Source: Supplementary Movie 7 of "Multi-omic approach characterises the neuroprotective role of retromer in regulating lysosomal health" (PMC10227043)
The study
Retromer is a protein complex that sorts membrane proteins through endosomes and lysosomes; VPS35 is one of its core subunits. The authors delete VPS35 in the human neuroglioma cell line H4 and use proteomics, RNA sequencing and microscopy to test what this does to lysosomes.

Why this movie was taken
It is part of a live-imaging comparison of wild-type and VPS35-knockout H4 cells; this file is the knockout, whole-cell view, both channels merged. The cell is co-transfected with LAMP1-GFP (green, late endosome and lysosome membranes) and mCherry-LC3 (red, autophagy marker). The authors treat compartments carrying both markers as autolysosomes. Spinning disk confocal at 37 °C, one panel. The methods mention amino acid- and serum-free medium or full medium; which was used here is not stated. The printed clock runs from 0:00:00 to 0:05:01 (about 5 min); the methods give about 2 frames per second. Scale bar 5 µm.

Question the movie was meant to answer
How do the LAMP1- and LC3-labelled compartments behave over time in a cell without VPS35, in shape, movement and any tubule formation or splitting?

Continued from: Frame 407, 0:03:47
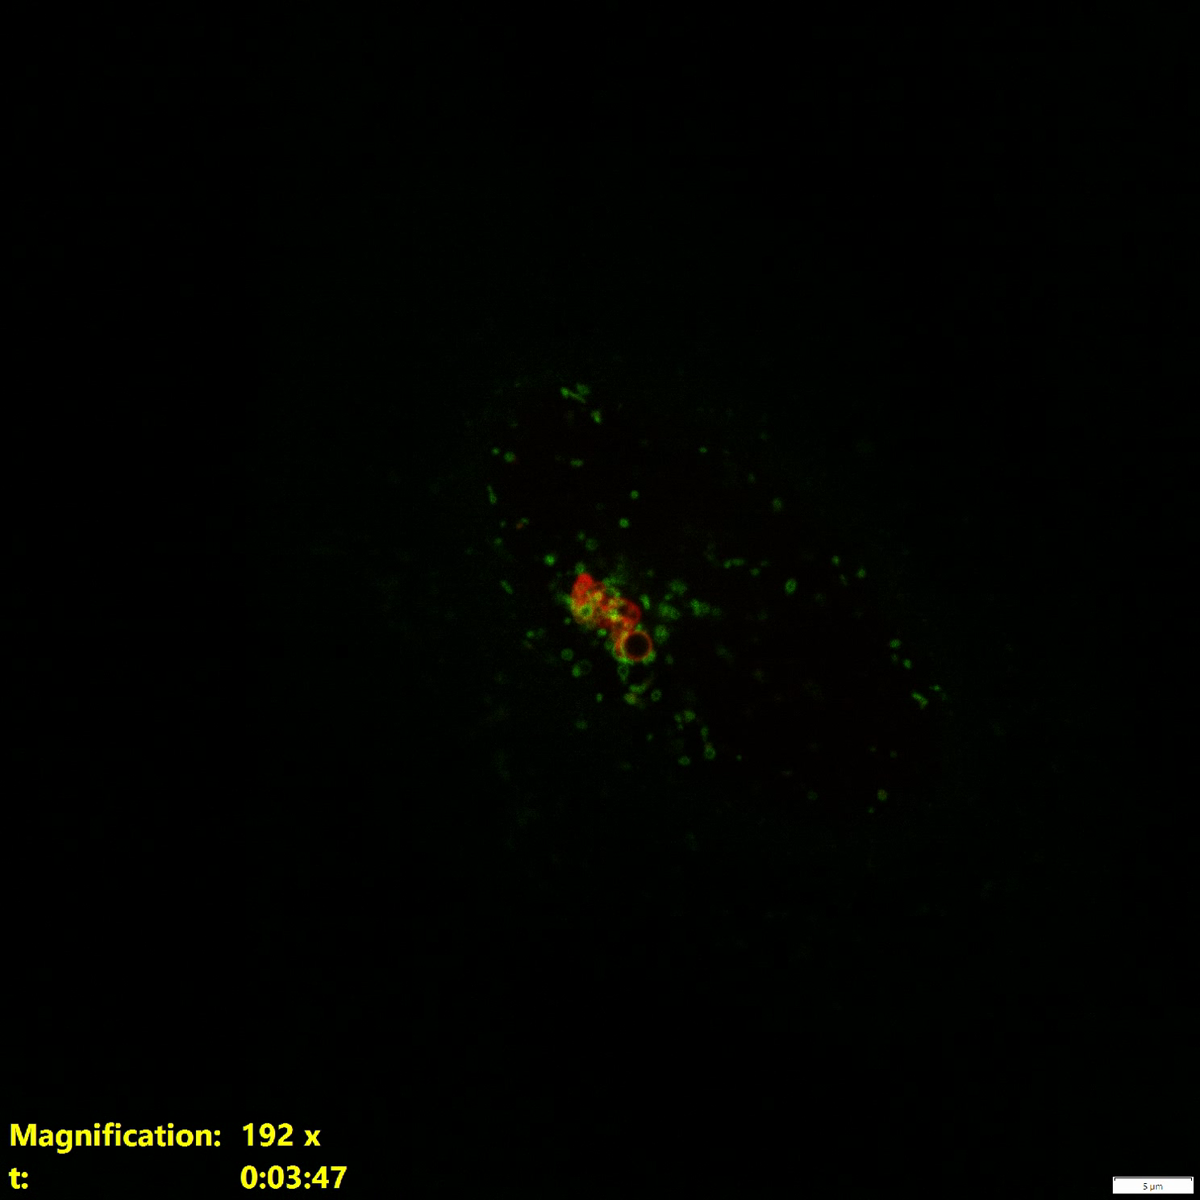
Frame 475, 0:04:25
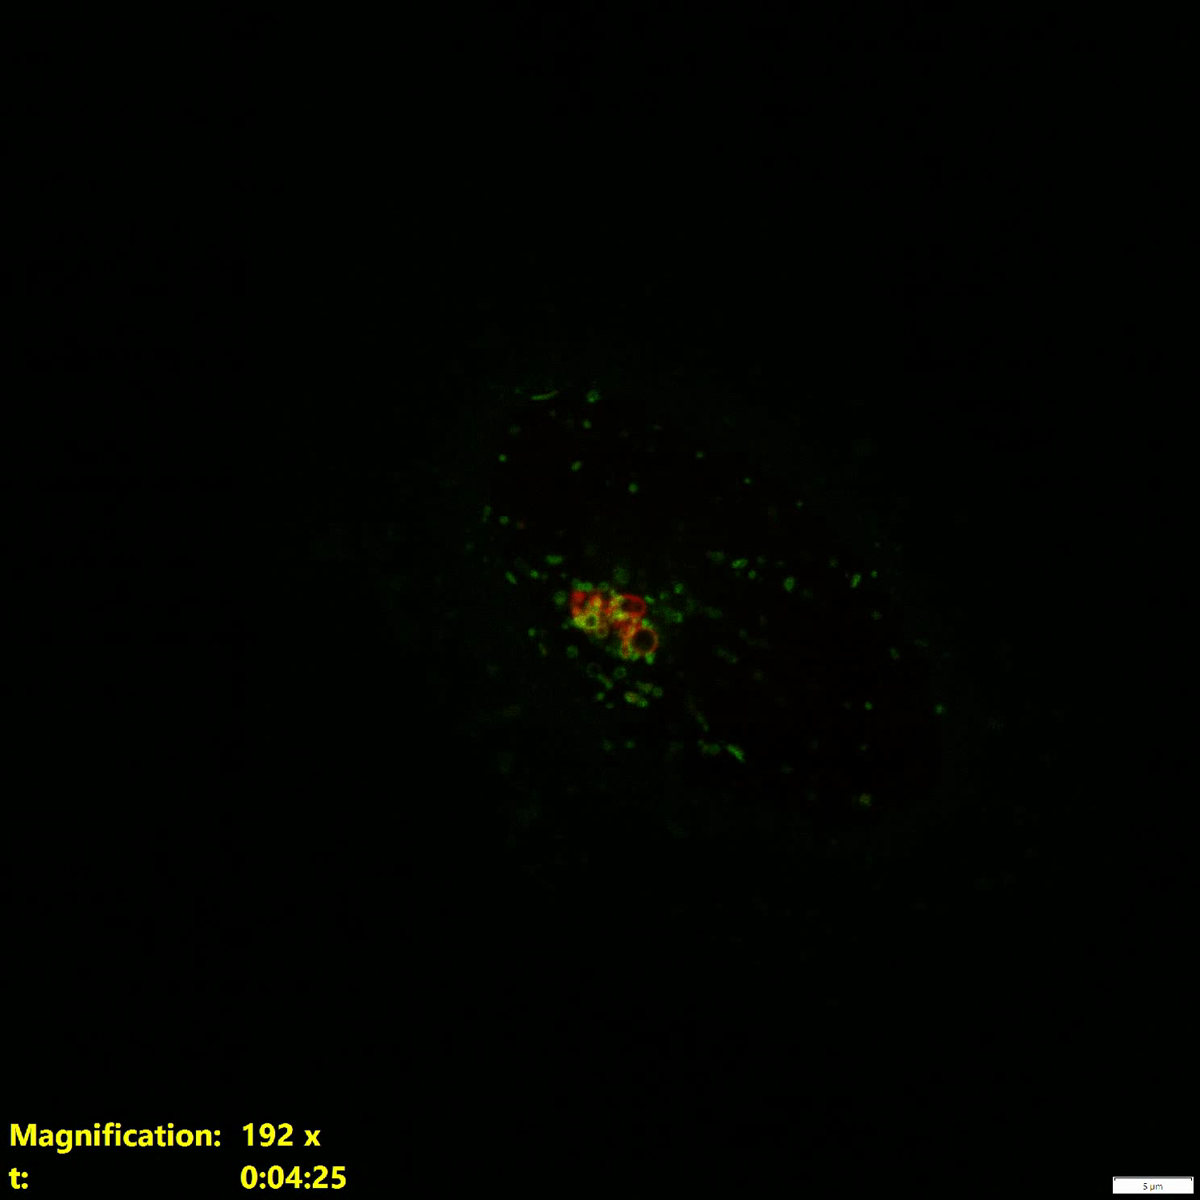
The LAMP1 membranes in this VPS35-null cell now show the best candidate for a tubule dividing, on the nuclear side about 6 µm from the large hollow vesicle. Scattered rings and dots there form short elongated pieces by 4:06, then a nearly continuous rod about 2 µm long at 4:12, and a thinner strand of roughly 3 µm at 4:19 to 4:20. Within the next second or two the strand parts: a bright piece about 1.7 µm long moves outward, leaving a fainter, beaded remnant with a gap of about 1 µm by 4:22. Both are still there at 4:25. A motor pulling a tubule outward until it split would do this, but a rod-shaped lysosome sliding off a dimmer neighbour on the same microtubule could too; LC3 is not evident.

At the edge of the nucleus, the slender tubule persists, dimming near 4:00, curling into an arc at 4:16 and straightening again within 2 s. Such bending shows a flexible, continuous membrane; it stays about 1.7 µm long at 4:25.

The uppermost LC3-rich body gradually flattens toward its neighbours, while a second hollow LC3 compartment shows a clearer lumen, from reshaping or a focus shift. The large vesicle keeps its approximate size and moves about 0.5 µm. Its LC3 rim has dimmed steadily along with the rest of the cluster, so bleaching is the likely cause.

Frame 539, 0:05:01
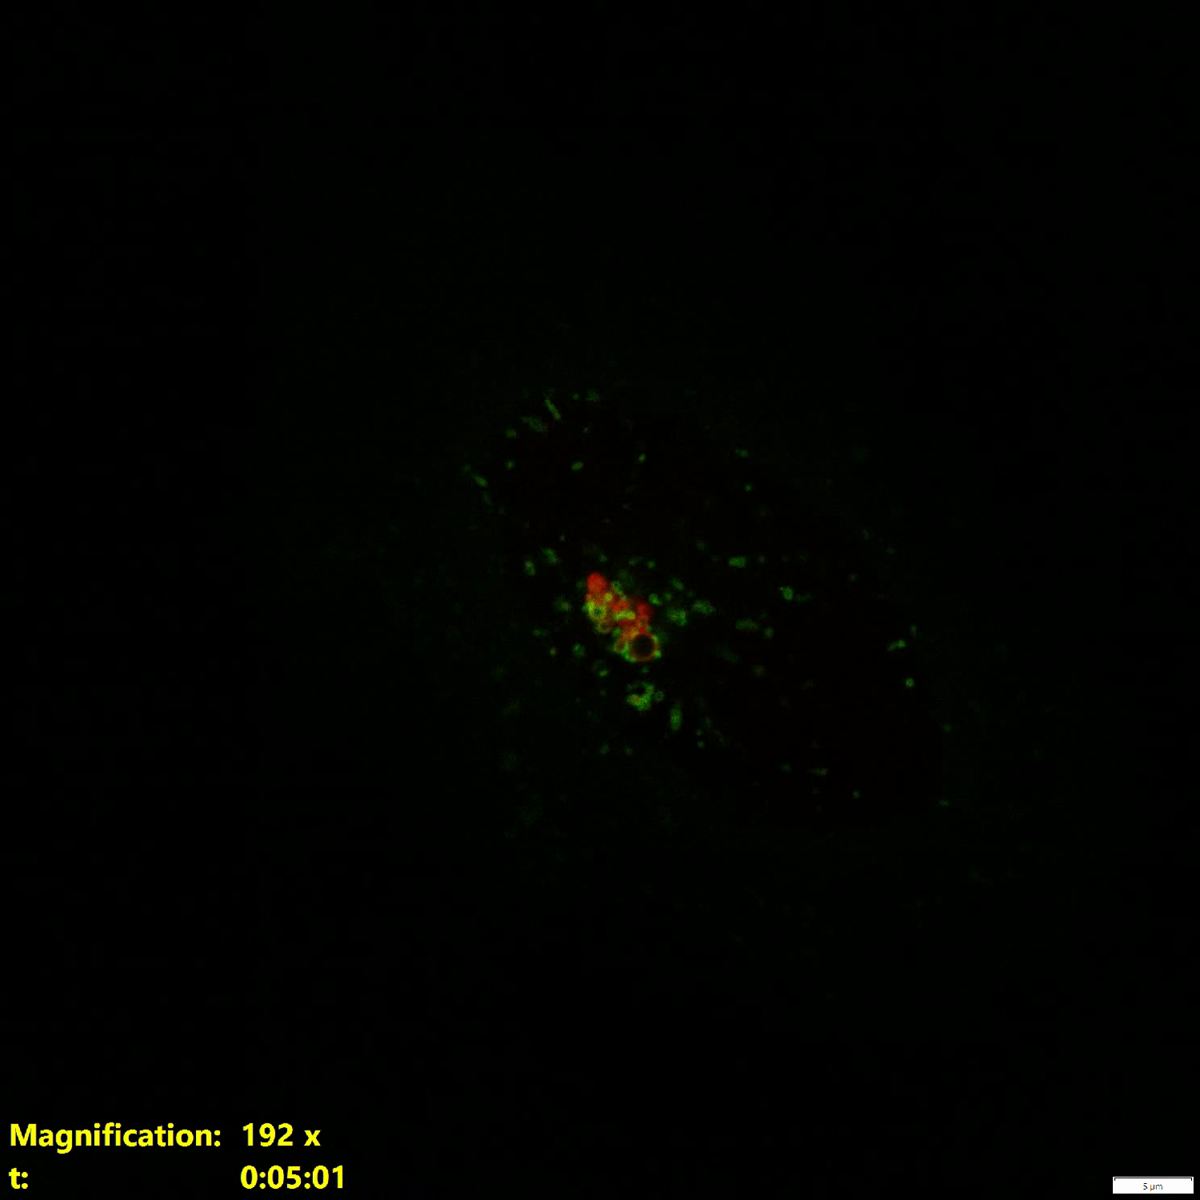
The anchored LC3 cluster undergoes its largest rearrangement so far. The uppermost LC3-rich body, flat through about 4:44, rises and rounds until by 5:01 it sits roughly 1.4 µm farther outward, with little LAMP1. The second hollow LC3 compartment loses its clear lumen between about 4:46 and 4:56. Motor pull or crowding probably reshapes these soft, connected members; tilting through focus could also hide the lumen.

Below the cluster, the LAMP1 compartments gather by 4:43. At 4:49 a thin LAMP1 strand, about 2.5 µm long, joins this clump to the lower edge of the large vesicle, and by 4:55 it is mostly gone. This is a candidate tubule, but aligned lysosomes would look alike, and no scission is resolved. The clump ends as a curved group with weak LC3.

The large vesicle stays intact, with LAMP1 patches against its outer and lower edge, consistent with lysosome contact. Over five minutes, this VPS35-null cell keeps its lysosomes mobile and forms short tubules, up to about 3 µm, while cutting remains unproven. In the paper's companion wild-type movie, one autolysosome holds a LAMP1 tubule around 10 µm long for about two minutes; nothing comparable forms here, though one cell of each cannot set rates.

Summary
Without VPS35, this H4 cell cannot assemble Retromer, the coat that retrieves membrane proteins from endosomes and lysosomes. Its compartments nevertheless keep moving and reshaping for the full five minutes, and they fall into two groups. LC3-rich membranes, several also carrying LAMP1, stay in one anchored cluster about 6 µm long over a flank of the nucleus. Small LAMP1 compartments, mostly with little LC3, shift around it within seconds, probably pulled by microtubule motors.

Beside the cluster, LAMP1 profiles link, separate and regroup repeatedly (0:00–0:57, 2:52–3:47), which best fits lysosomes touching and parting. At 1:05–1:08 a small LC3 dot reaches a LAMP1 compartment along a thin strand. About 15 µm away, one compartment lengthens its tail at 1:07–1:10, shows an LC3 spot in its body from 1:27, withdraws the tail by 1:45 and has it again by 1:48. It is gone by 2:19, probably out of focus. At the nuclear edge, a slender LAMP1 tubule bends and turns from 3:36 to 4:25.

The nearly 2 µm hollow LC3-rimmed vesicle persists throughout. Its neighbours reshape most near the end, when the uppermost LC3-rich body rises and rounds (4:44–5:01). No scission or fusion is proven.

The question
The movie answers this partly. Movement and shape change are clear: small LAMP1 compartments rearrange constantly, while the LC3-rich cluster stays in place but deforms (compare 0:00, 2:01 and 5:01). Short tubules do form, best supported by the distant body with a continuous tail (1:10–2:09) and the flexible rod at the nuclear edge (arc at 4:16). The distant body carries LC3, so some tubulation from an autolysosome is likely even without VPS35. Thin profiles at 0:34, 2:27 and 4:49 are weaker candidates. Splitting is unproven; the best candidate is the strand that parts at 4:20–4:22, and earlier separations (0:48, 2:52, 3:09) could equally be touching lysosomes parting. The contrast with wild type is in scale: in the companion wild-type movie one autolysosome holds a tubule around 10 µm long for about two minutes, whereas convincing tubules here reach about 3 µm and the LC3-rich cluster sends out none that is clear. That fits perturbed autolysosome tubulation rather than its absence, but one cell of each cannot establish a rate.

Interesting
The large vesicle's rim carries strong LC3 with a weak, complete LAMP1 ring. LC3 may have been attached directly to a single membrane, a route that needs K490 of ATG16L1 (PMC9082624), or this may be an autolysosome that has kept its LC3. The pattern is clear, its cause uncertain, and overexpression could contribute. Testing endogenous LC3, electron microscopy, and loss of FIP200 versus the ATG16L1 K490A mutant would separate these.

LAMP1 gathers along that vesicle's edge from about 3:02. Lysosomes may dock there without fusing, or fuse slowly. I am moderately sure of the contact. The rim's LC3 roughly halves over the movie, but the whole cluster fades with it, so bleaching explains this best. Preloaded fluorescent dextran would report content mixing, and HOPS depletion would test the fusion machinery.

The LC3 dot drawn to a LAMP1 compartment at 1:05–1:08 could be a retracting tubule or an arriving autophagic vesicle. The movement is clear, its outcome is not, because LC3 in the compartment does not stay raised. Faster imaging in several focal planes with a microtubule label, in VPS35-rescued and knockout cells, would separate these.

